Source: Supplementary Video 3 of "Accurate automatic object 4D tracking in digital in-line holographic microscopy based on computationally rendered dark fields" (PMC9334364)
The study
The authors present DarkTrack, an algorithm that finds objects in 3D from single in-line (Gabor) holograms and links their positions over time. They test it on simulated microbeads and on live human and goat sperm.

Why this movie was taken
It is the experimental test on live human spermatozoa, unlabelled, recorded in-line with an objective lens. Top left: input hologram. Top middle: classical reconstruction (CR), the background-free hologram numerically refocused to one plane, z = 0 µm. Top right: extended depth of focus (EDOF) image, merging each detected object's dark-field signal from its own focal plane. Red-to-bright colours in these two panels are computed signal, not fluorescence. Bottom left: reconstructed 3D positions; colours appear to separate individual cells. Bottom right: path of a single sperm, apparently an enlargement of the red box. Axes are in µm (field about 320 × 240 µm, z from -20 to 20 µm). Frames are numbered up to 300; the time interval is not given.

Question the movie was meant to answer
Can individual sperm be located and followed in 3D over time from these holograms, and what paths do they take?

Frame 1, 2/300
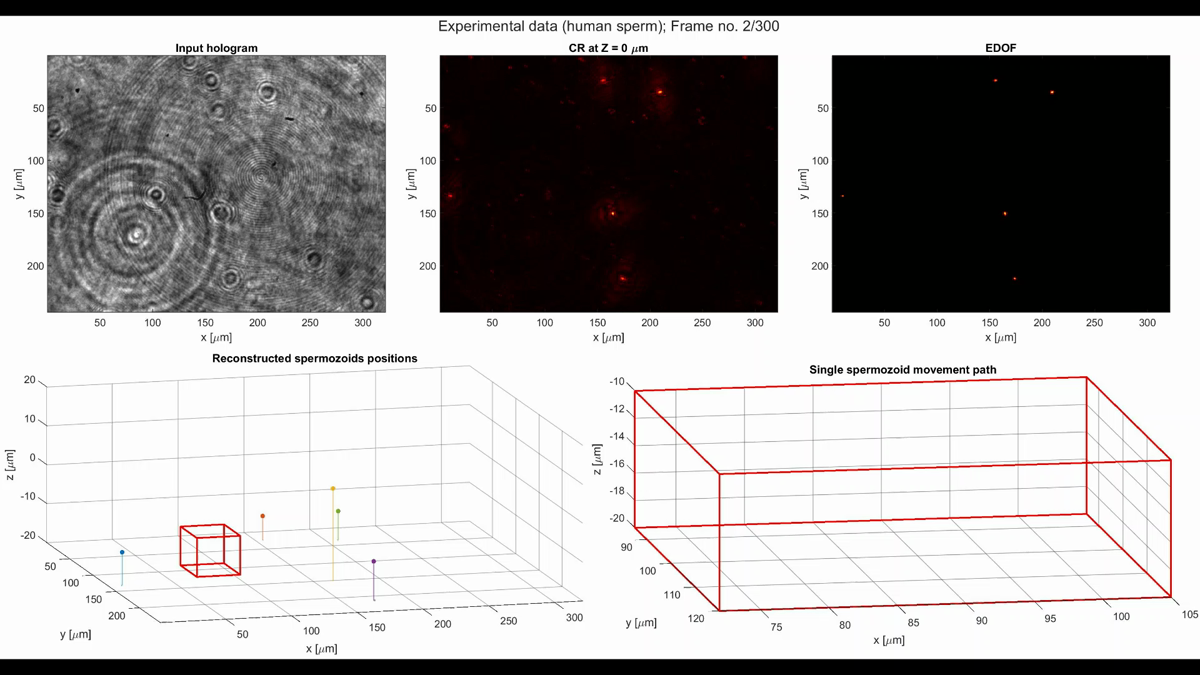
Human sperm are self-propelled cells: a compact head about 5 µm long carries the condensed paternal DNA and acrosome, and a flagellum roughly 50 µm long drives it. From other work, dynein motors slide the axoneme's microtubule doublets using ATP from midpiece mitochondria and glycolysis along the tail. The resulting bending waves push the cell forward while the head wobbles and often rolls, so paths can be zigzag, helical or curved, and swimmers tend to gather near surfaces. The experiment asks whether these paths can be recovered in depth as well as in plane.

At this moment five cells are detected, well separated across the field. Four lie low in the volume, at roughly z = -10 to -14 µm, and one sits higher, near z = +4 µm, so the population already occupies different depths. Each appears as a compact spot, probably the dense, strongly scattering head; no tail is resolved. Several ringed objects in the raw hologram, including the largest, have no matching detection. These are probably stationary cells or debris removed with the background. No tracks exist yet and the enlarged volume is empty, so motility, speed and beat pattern cannot be judged from this frame.

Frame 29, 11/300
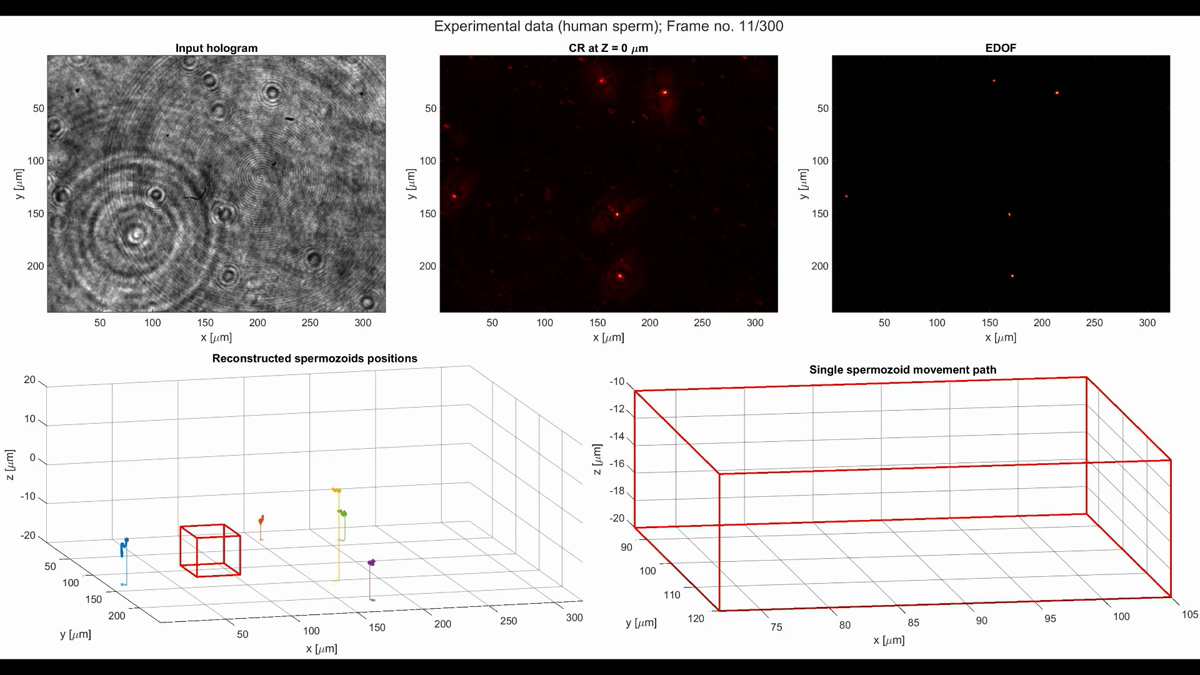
All five tracked sperm are swimming, each on its own course. Over nine frames three heads advance about 3-5 µm toward higher x, while the other two shift only 1-3 µm toward lower x. These differing directions argue against bulk flow or stage drift and point to flagellar propulsion. Several undetected ringed objects stay put, supporting the idea that they are stationary and were removed as background.

At least two heads, the one at the low-x edge and the one nearest x = 215 µm, swing sideways by a few micrometres and return as they advance. This is probably the head recoiling against the beating tail, with one swing lasting roughly nine frames. The short tracks also spread by a few micrometres in z, most clearly for the low-x cell, which could reflect out-of-plane beating or rolling, though axial localisation error could contribute. Changing faint halos around some heads may come from out-of-focus flagella. No cell has entered the boxed volume, and path type cannot yet be classified.

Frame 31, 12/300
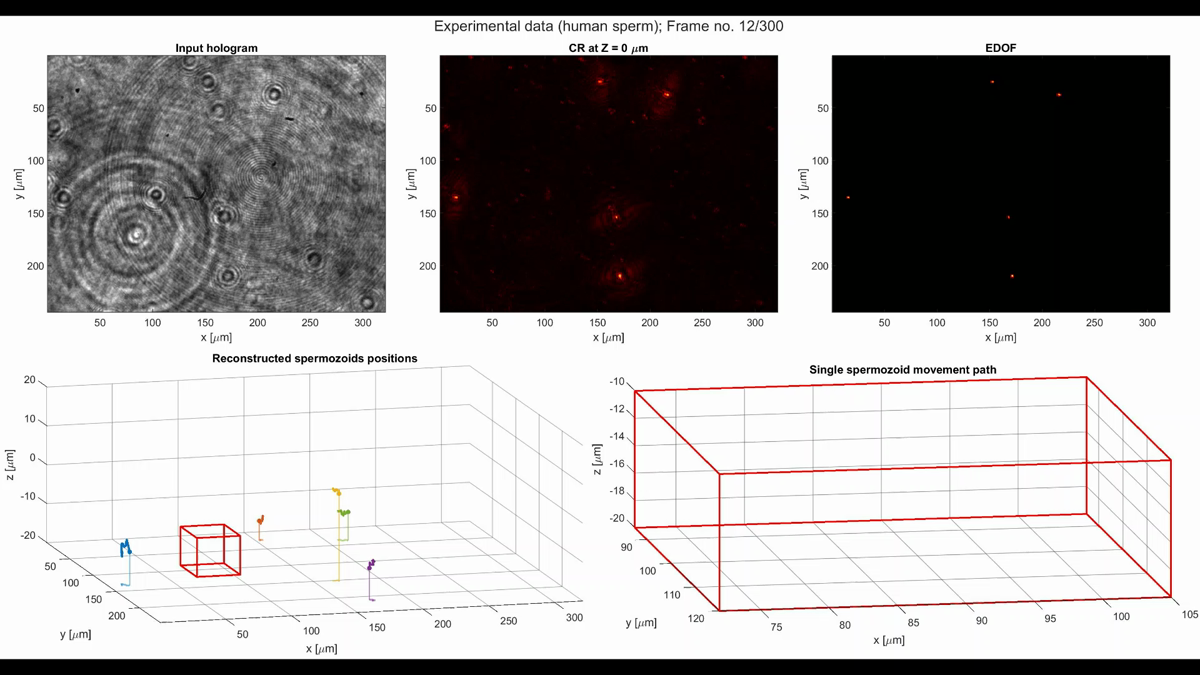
The five sperm keep swimming, but this one-frame change is too large and too shared to be a flagellar stroke. Four heads jump about 2-3 µm together, roughly two to six times their usual step, while the cell near y = 210 µm moves only about 0.2 µm. Separate cells have no reason to surge in the same instant, they jump in different directions, and the stationary objects do not shift, so stage drift is excluded. A few recorded frames were probably skipped here. Each jump is then ordinary forward travel plus part of a head swing, and the fourth cell may have swung back to nearly where it was.

The central cell shifts mainly toward higher y and slightly lower x, with its faint fan of scattered light weighted toward the opposite side. A trailing tail would lie there, so the fan may include the out-of-focus flagellum, although scattering by the head could also make it. The low-x cell's halo changes orientation and its apparent depth changes, but one step cannot separate rolling from axial error. The boxed volume remains empty.

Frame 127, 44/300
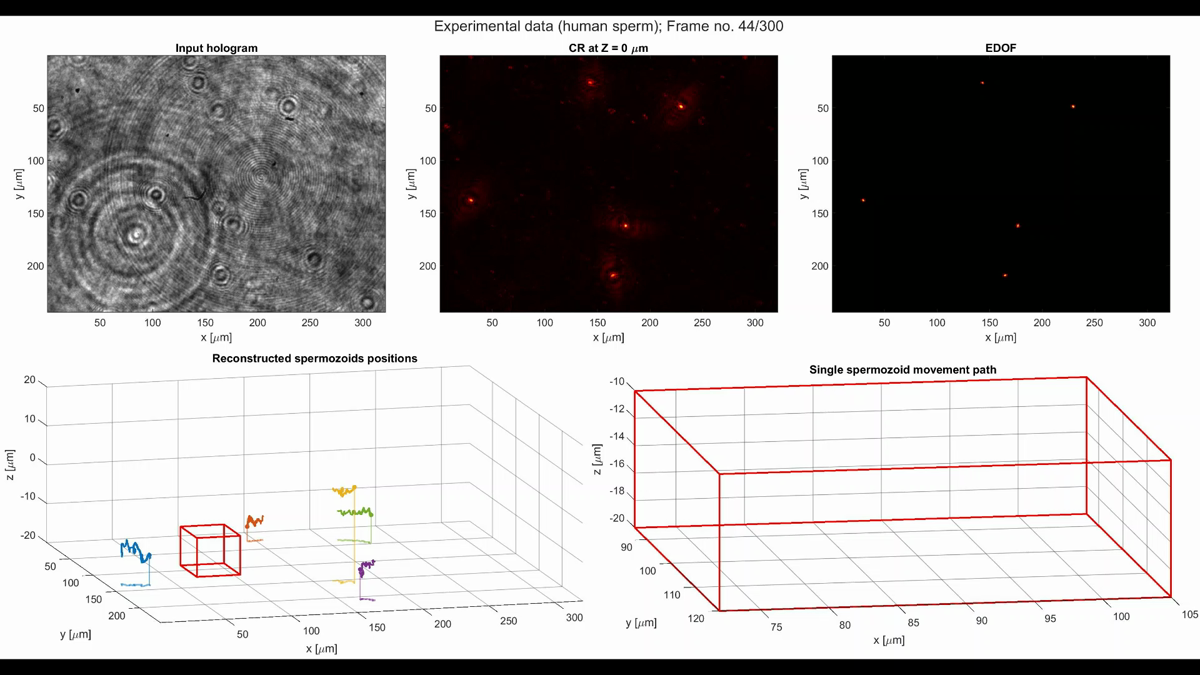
The five sperm keep swimming, and wobble now resolves into progressive paths. Over 32 frames the cell that began near x = 210 µm travels furthest, about 17 µm, bending gradually toward higher y. The low-x cell gains about 15 µm in uneven advances, and the remaining three gain about 7-12 µm. Each keeps its own heading while ringed objects without tracks stay put, so flagellar propulsion remains the best explanation. Differences in beat frequency, amplitude or asymmetry probably underlie the spread in progress.

The central cell swings much more widely than the others. Its head goes about 6-8 µm from side to side, one full swing taking roughly 20 frames, against 7-10 frames for the other cells, so its apparent doubling back is one wide, slow yaw. Its halo extends on both sides of the head and rocks as the head swings, which fits light scattered by a turning, elongated head better than a simple trailing tail.

Depth behaviour also differs. The fastest cell and the central one hold nearly level, whereas the low-x cell zigzags and sinks about 2-3 µm and the cell near y = 210 µm also drops about 2 µm. Rolling or a tilted course could explain this, but axial error may add jitter. No helix is established.

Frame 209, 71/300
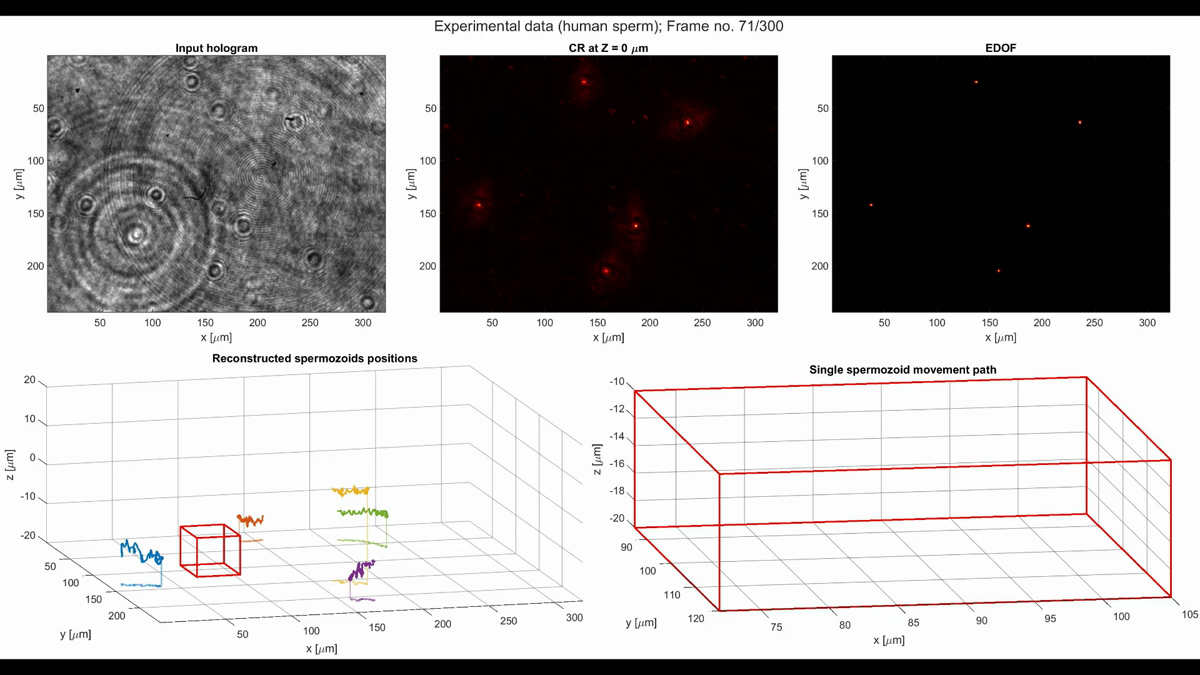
The five sperm sustain their swimming with no visible pausing, so their flagella are probably still well supplied with ATP. Over 27 frames the fastest cell gains about 16 µm, slightly above its earlier rate per frame, and the others about 6-10 µm. The fastest cell now advances more in y than in x, continuing its bend at nearly constant depth. A persistently asymmetric flagellar beat could steer this arc. Nearby surfaces also promote curved swimming in other work, but no boundary is identified here.

The central cell keeps its wide, slow yaw, and underneath it follows a net course of about 10 µm toward higher x. Its halo turns from lying along x to lying along y, as expected if the halo turns with the head; a bending tail could contribute.

The cell that began near y = 210 µm turns toward lower y and has sunk to about z = -14 µm, some 3-4 µm below where it started, close to the depth of the low-x and low-y cells. The low-x cell's sinking slows and its depth swings shrink, weakening the idea of a steadily tilted descent. No helix is established, and the boxed volume remains empty.

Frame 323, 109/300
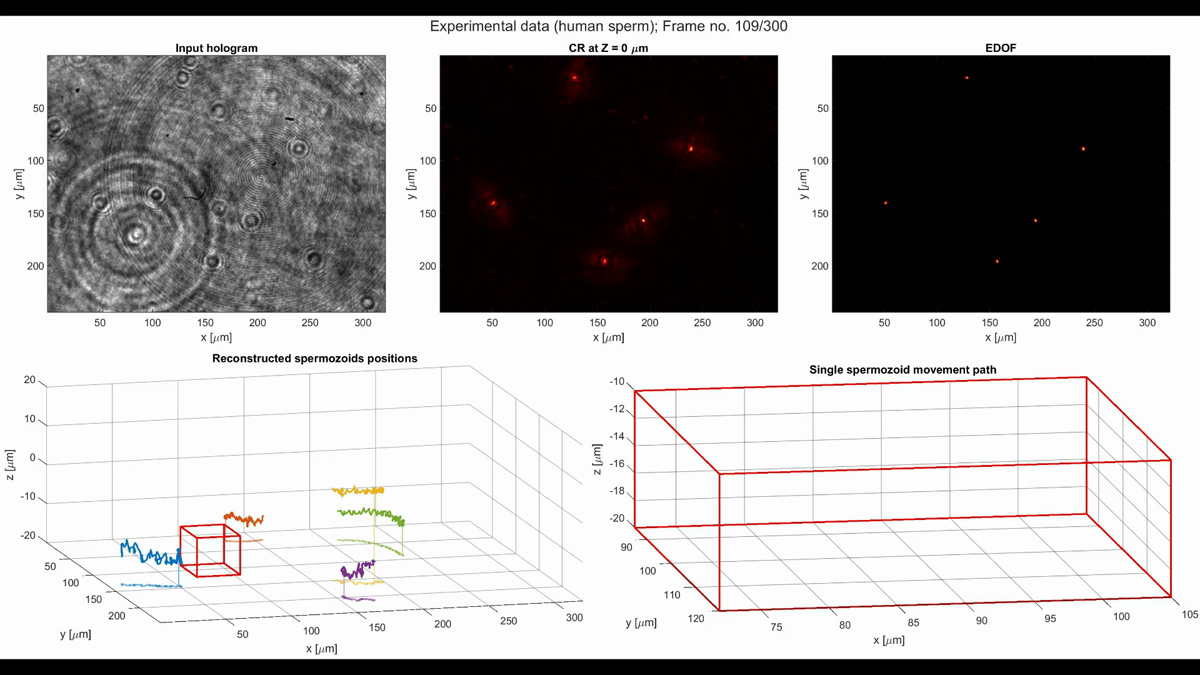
The five sperm hold their separate courses, and the fastest cell gives a clear sign of sustained steering. It covers about 25 µm in 38 frames, a little faster than before, but its path has swung almost entirely toward higher y while its depth stays nearly constant. A lasting bias in the flagellar beat probably turns it without costing speed. The fourth cell, which began near y = 210 µm, also steers: it covers about 9 µm as its heading turns steadily through roughly 60°, from lower x round to lower y. The low-x cell adds about 14 µm at a roughly steady mean depth, so its earlier sinking has not continued. The other two gain about 9-10 µm each.

The central cell first advances toward higher x, then slips back about 4 µm while shifting toward lower y, another of its wide yaws on a course that is itself turning toward lower y.

The halos mostly spread across each cell's course and rock from side to side with the head. An elongated object scatters light mainly across its long axis, so the halos probably report which way the head points rather than the position of a trailing tail. No helix is established, and the boxed volume remains empty.

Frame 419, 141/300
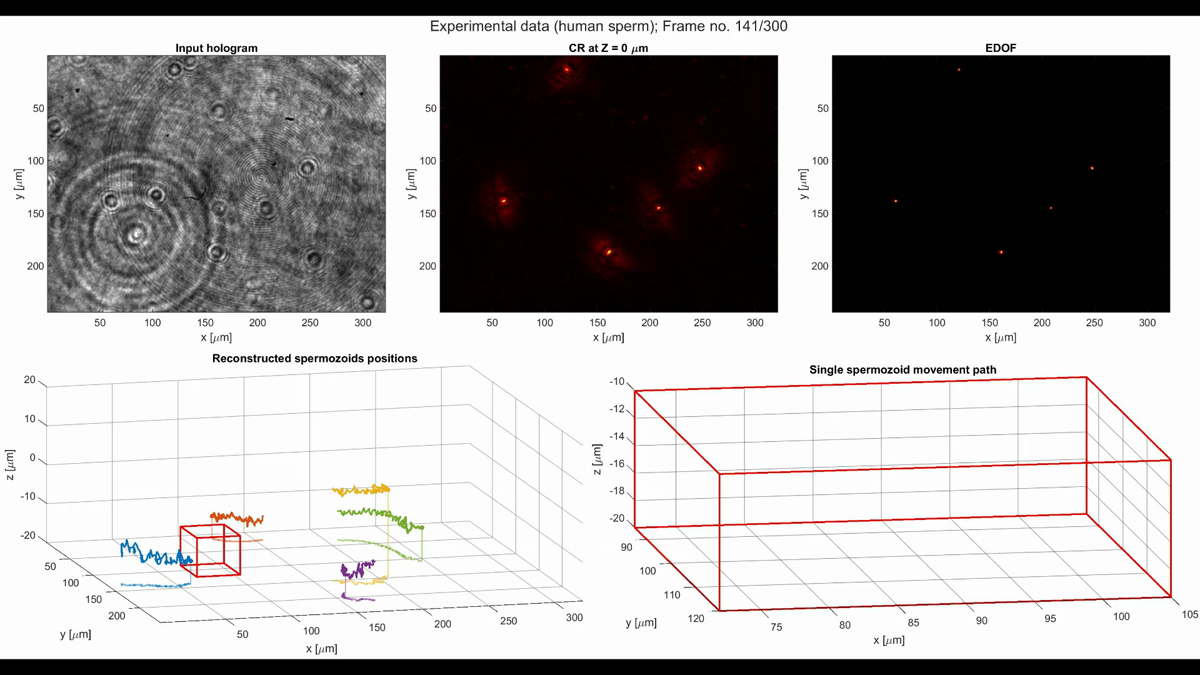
The five sperm keep swimming, and the central cell gains about 19 µm in 32 frames, roughly twice its earlier progress and close to the fastest cell. Part of this is one sweep of its wide yaw: between frames 114 and 120 the head moves about 9 µm toward higher x, then by frame 127 it swings back about 2 µm and goes on toward lower y. About a third of the sweep falls in one step, at which all the other cells also step further than usual, so a skipped frame probably enlarges it. A sudden burst of beating is not needed. Its halo turns with the sweep, as the head would, and its depth changes little.

The fastest cell holds its speed, covering about 20 µm, but regains a component toward higher x. Its arc has stopped tightening, so the beat bias is probably not constant, which weakens the earlier idea of sustained steering. Its head also makes one swing of nearly 6 µm near frames 122-127, about twice its usual width.

The other three each gain about 10 µm. The fourth keeps curving and now heads toward higher x and lower y; the low-y cell nears the field edge. The low-x cell overlaps the box only in projection, and the enlarged volume remains empty.

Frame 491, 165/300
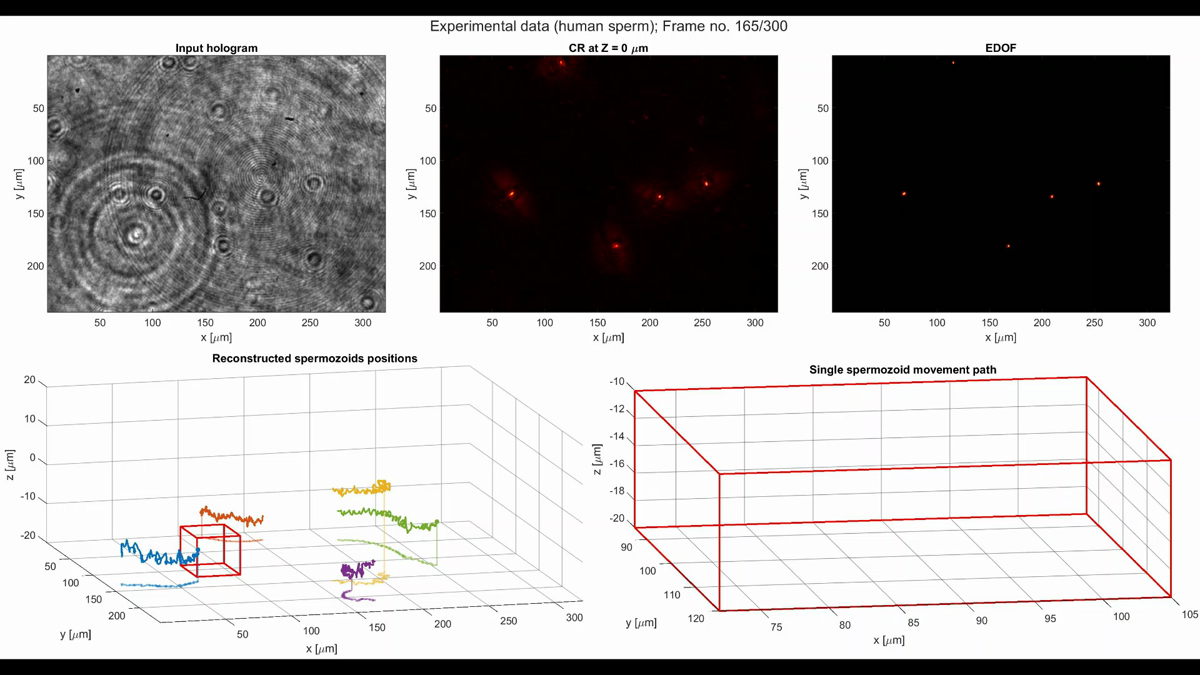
The five sperm keep swimming, and the central cell shows again how far a head can stray from its net course. It advances about 11 µm toward lower y in 24 frames, but swings roughly 6 µm toward lower x and then returns. This is one full cycle of the wide yaw it has shown before, again about 20 frames long, so it is a regular slow swing and probably reflects the cell's own beat rather than a change in steering. Its halo turns with the head through the swing.

The fastest cell holds its pace, gaining about 16 µm, mostly toward higher y, and climbs about 3 µm to near z = -9 µm. It and the central cell draw to within about 46 µm in plane and their halos nearly meet, but their heads remain about 12 µm apart in depth and neither visibly responds to the other. Between frames 159 and 160 all five heads step further than usual at once, again probably skipped frames.

The remaining three each gain about 9-10 µm. The fourth continues its curve toward higher x and the low-y cell is almost at the field edge. The low-x cell now heads toward both higher x and lower y, on course for the boxed volume, though it remains outside; it is the likely candidate for the enlarged path.

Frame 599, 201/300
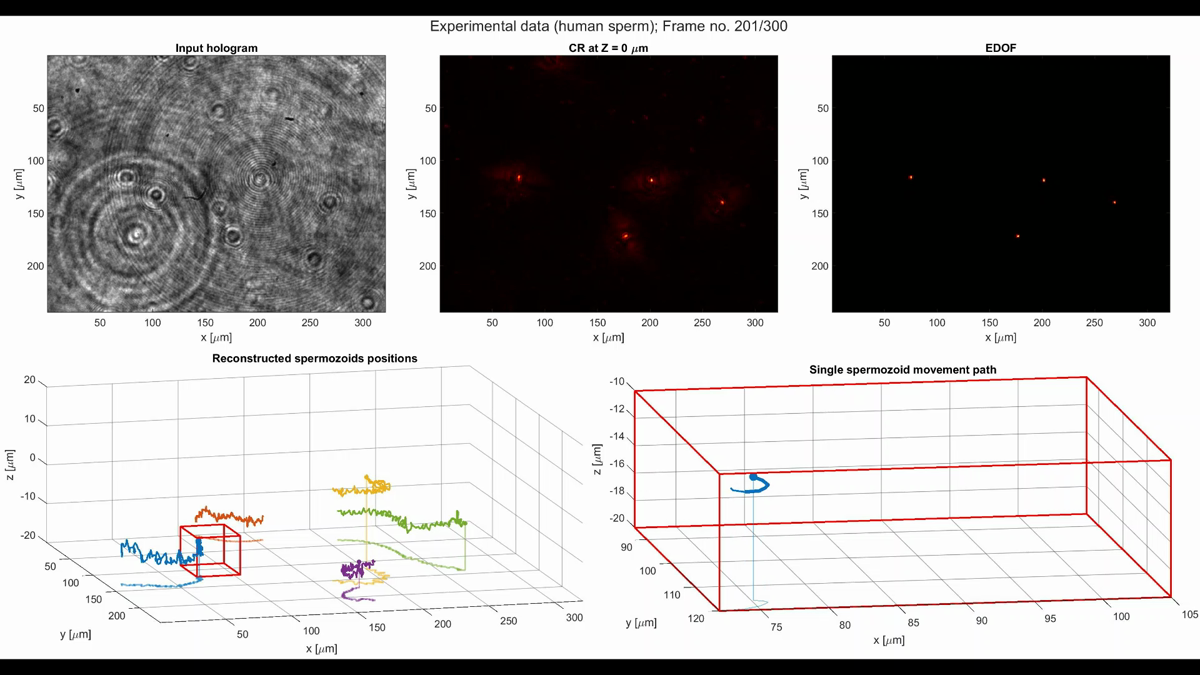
The tracked sperm keep swimming, and the low-x cell, as predicted, is the one followed in the enlarged volume. It advances about 17 µm in 36 frames, now mostly toward lower y, and enters the box by frame 195. Over the next six frames its head swings about 3 µm toward higher x, then hooks back while moving toward lower y, with little net depth change near z = -11 µm. This probably traces head yaw, with the front of the cell recoiling as a flagellar bend passes; rolling may add to it. A single hook cannot establish a helix.

The low-y cell swims out of view. Its head is last detected at frame 183, and scattered light remains at the edge, perhaps from the head just beyond it or the trailing tail.

The fastest cell gains about 23 µm, again toward both higher x and higher y, and keeps climbing until it is near z = -8 µm, about 4 µm above its level at frame 141. The central cell gains about 17 µm the other way, toward lower y, so the two separate; neither appears captured or markedly slowed. The fourth gains about 13 µm and has now turned so far that it heads almost straight toward higher x, roughly the reverse of its early course.

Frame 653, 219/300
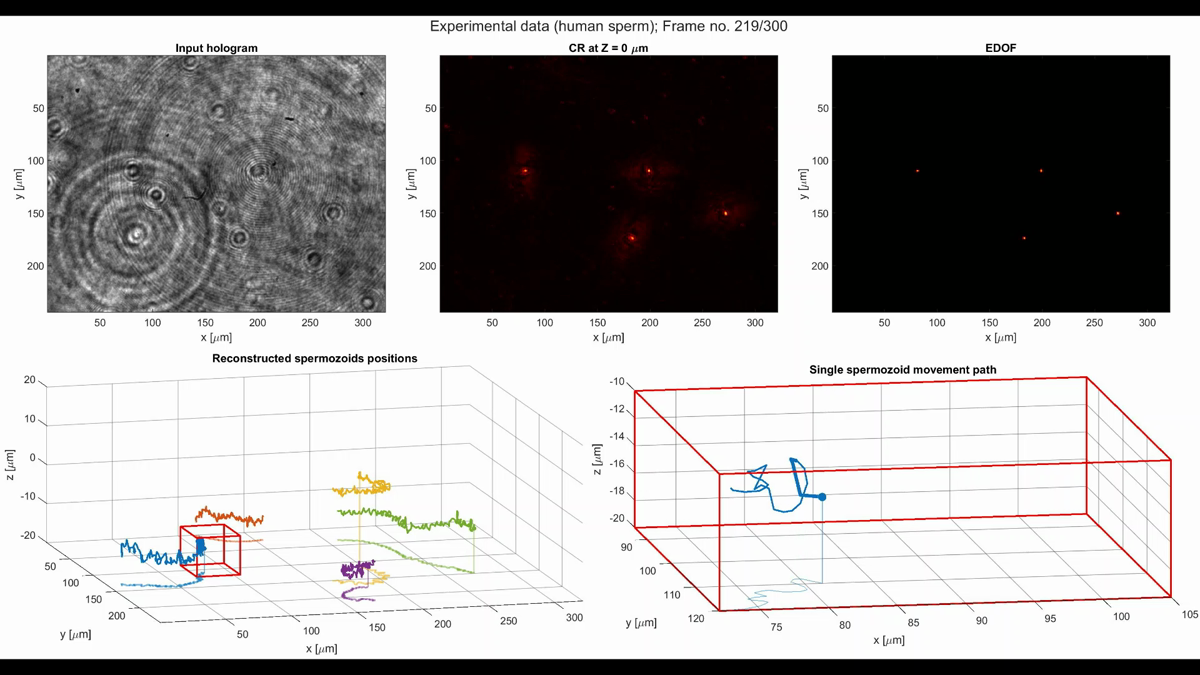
The low-x sperm now shows that its head wobble has a depth component, which the single hook could not establish. In 18 frames the cell advances about 9 µm toward higher x and lower y. Its head drops several micrometres between frames 204 and 210, rises about 3 µm by frame 214, loops partly back, then drops again by frame 219, and the mean depth falls by about 2 µm. Sideways and depth motion appear linked in a continuous loop, with roughly nine frames between lows, close to the earlier wobble. An out-of-plane beat, probably with head rolling, would produce this, and random axial error alone fits less well. The loops are unequal, but all four heads jump together between frames 204 and 205 and again between 218 and 219, so skipped frames distort their shape; a regular helix is still not shown.

The central cell gains about 9 µm toward lower y, its halo swinging to steep angles and back as its head yaws widely. The fastest cell gains about 11 µm, again mostly toward higher y, and stops climbing. The fourth gains about 6 µm toward higher x, still curving.

